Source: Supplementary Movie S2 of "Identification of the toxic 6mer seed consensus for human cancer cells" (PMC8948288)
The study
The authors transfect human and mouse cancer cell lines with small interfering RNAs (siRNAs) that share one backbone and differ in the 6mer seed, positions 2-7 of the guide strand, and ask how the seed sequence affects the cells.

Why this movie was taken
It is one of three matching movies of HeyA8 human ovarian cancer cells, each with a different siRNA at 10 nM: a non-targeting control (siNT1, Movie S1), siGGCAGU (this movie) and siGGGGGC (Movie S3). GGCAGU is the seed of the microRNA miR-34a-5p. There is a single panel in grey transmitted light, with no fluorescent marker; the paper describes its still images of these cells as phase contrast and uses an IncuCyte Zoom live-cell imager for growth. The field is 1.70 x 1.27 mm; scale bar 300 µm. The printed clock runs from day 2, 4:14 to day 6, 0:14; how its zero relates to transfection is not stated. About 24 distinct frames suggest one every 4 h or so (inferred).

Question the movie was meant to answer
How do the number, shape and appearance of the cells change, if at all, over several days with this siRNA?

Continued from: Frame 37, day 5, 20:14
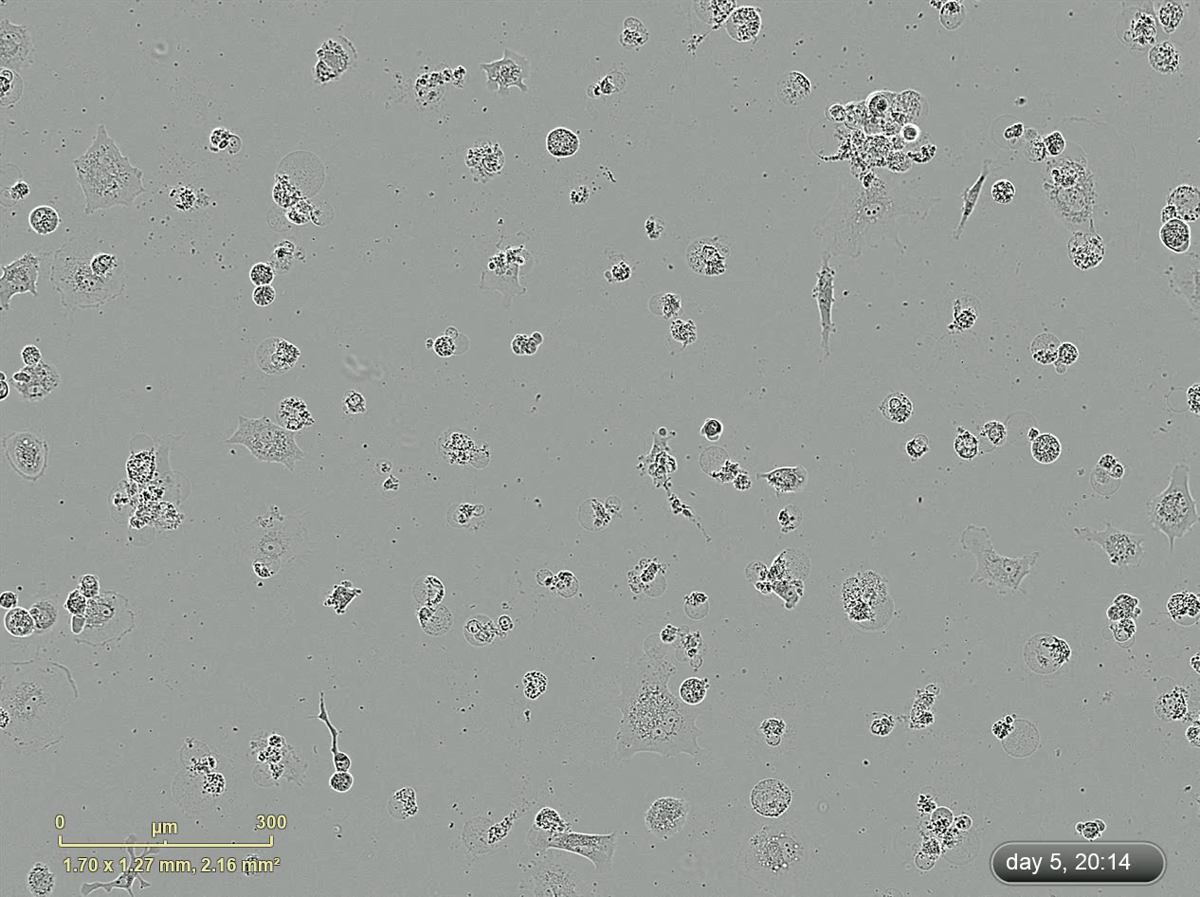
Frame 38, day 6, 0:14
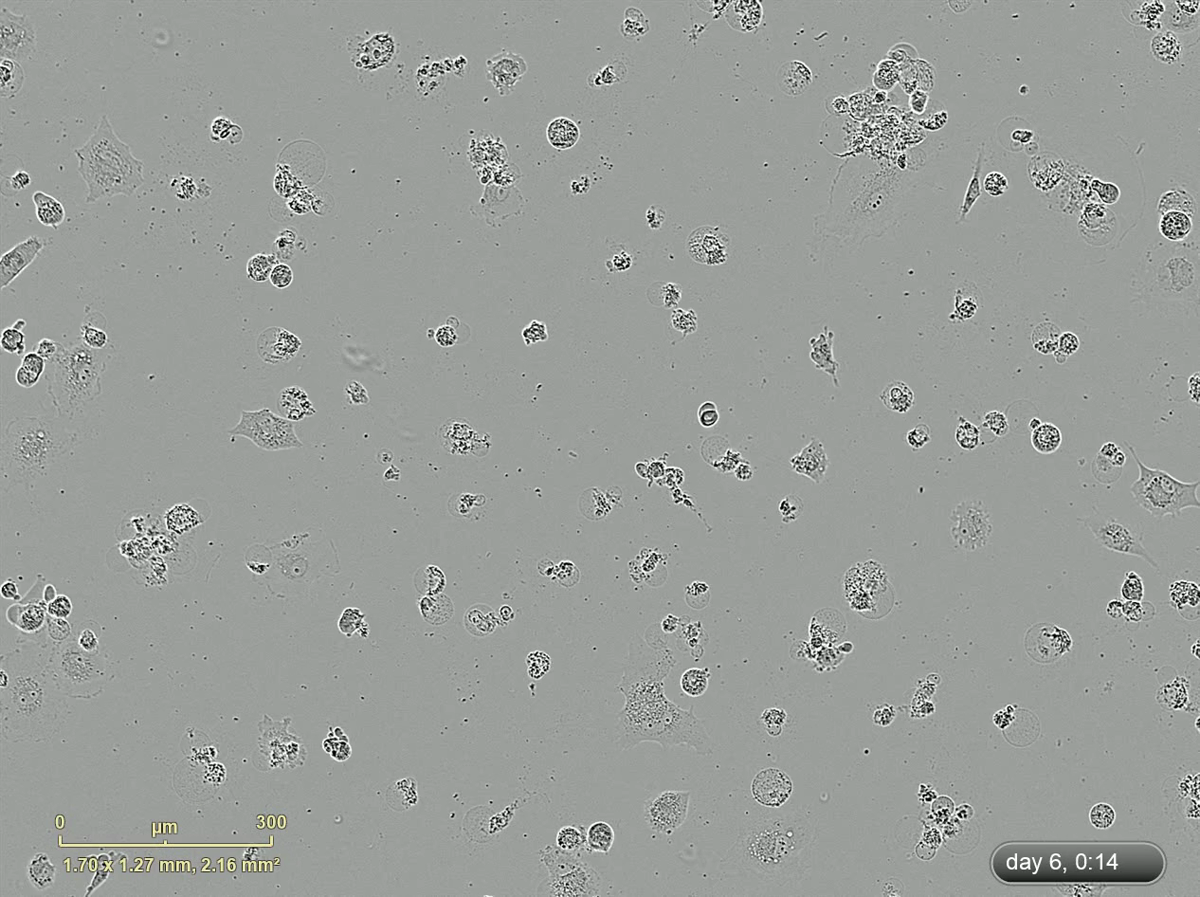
The culture reaches the end of the movie with a few survivors still active and attached-cell area down to about a third of its day 2, 4:14 value. One of the two spindles shortens into a ragged, blebby body while the other stays slender. At lower left, the long beaded cell that had drawn a round body along is gone, and a lobed cluster lies nearby, probably its remains. At the top, left of centre, a star-shaped cell draws in its points and turns more compact, and a fan-shaped cell at the bottom rounds up, both consistent with continuing loss of adhesion.

Others build adhesions: the cell beneath the upper-right heap widens, one at far right extends long arms, and a round cell low in the centre becomes angular, so rounding is still reversible. Beside the heap, a very thin sheet appears to surround failing bodies, supporting debris gathering.

Over almost four days, asynchronous deaths and no convincing division leave sparse, often enlarged survivors among remnants, while siNT1 cells pack the whole field by this clock. That makes the guide sequence, rather than transfection, the likely cause; repression of cell-cycle and survival genes through the seed, as reported for this seed in HeyA8 cells [PMC6206098], would fit, but no transcript is measured here.

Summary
HeyA8 cells stay alive on plastic by balancing actomyosin pull against integrin adhesion, and the population grows only if division outpaces death. Here the siRNA's GGCAGU seed probably represses many mRNAs through Argonaute; in earlier HeyA8 work this seed alone lowered mostly the same genes as miR-34a-5p, many needed for survival and division [PMC6206098]. The seeded cells first attach, spread and roughly double by day 1. At day 2, 4:14 the area of flat cells is near its peak, but some cells already form blebbed clusters. Loss begins late on day 2 and is fastest through day 3, and by 20:14 about half that area is gone: cells fail one at a time, retracting, rounding up, then fragmenting or swelling with a pale bubble. Survivors still crawl, and some rounded cells re-spread, so rounding alone does not commit a cell to death. From day 5, 0:14 long-lived cells contract, and several die. By day 5, 16:14 crawling cells pull remnants into heaps. At day 6, 0:14 a few spread cells, some very broad, lie among uncleared remains. I saw no convincing, lasting division after day 2, 4:14.

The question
Flat-cell area falls to about a third between day 2, 4:14 and day 6, 0:14, while refractile bodies occupy two to three times more of the field early on and then level off. Spread and spindle cells give way to rounded, blebbed and swollen bodies, while some survivors become broad, granular or vacuolated. With siNT1 the cells cover about nine-tenths of the field by day 2, 4:14 and end as a packed layer, so transfection alone does not explain the loss. siGGGGGC empties its field sooner, but a patch of spread cells then grows in from one corner, which does not happen here. These comparisons favour the guide sequence as the cause, with one field of each. The shapes fit apoptosis with later membrane failure, but there is no death marker, 4-h gaps could hide divisions, and no target mRNA is measured.

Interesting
An angular cell at upper left appears in nearly the same place, spread and single, from day 3, 20:14 to day 6, 0:14. It could be arrested or senescent rather than untransfected, since an untransfected cell should divide. I am moderately sure it is one cell; labelled siRNA, FUCCI and senescence staining would test this.

Two long-lived broad cells carried two nucleus-like ovals by day 2, 16:14. One, at first full of vesicles, kept both within one outline until it contracted at day 5, 0:14, and it collapsed by 12:14; the other, carrying debris, rounded at day 5, 0:14 and formed a pale bubble by 4:14. Failed cytokinesis is plausible, and related toxic siRNAs are reported to cause a form of mitotic catastrophe [PMC5655136], but siNT1 cultures also contain some very large cells, so my confidence is low. H2B and membrane reporters at 5-min intervals would separate it from fusion.

Many cells stay round for hours before a pale bubble forms, others bubble within 4 h, and some bubbled remains persist for over a day. This suggests secondary necrosis after slow or fast dying (moderate confidence). Caspase-3/7 and membrane-integrity dyes, with caspase inhibition or gasdermin E loss, would give the order and mechanism.

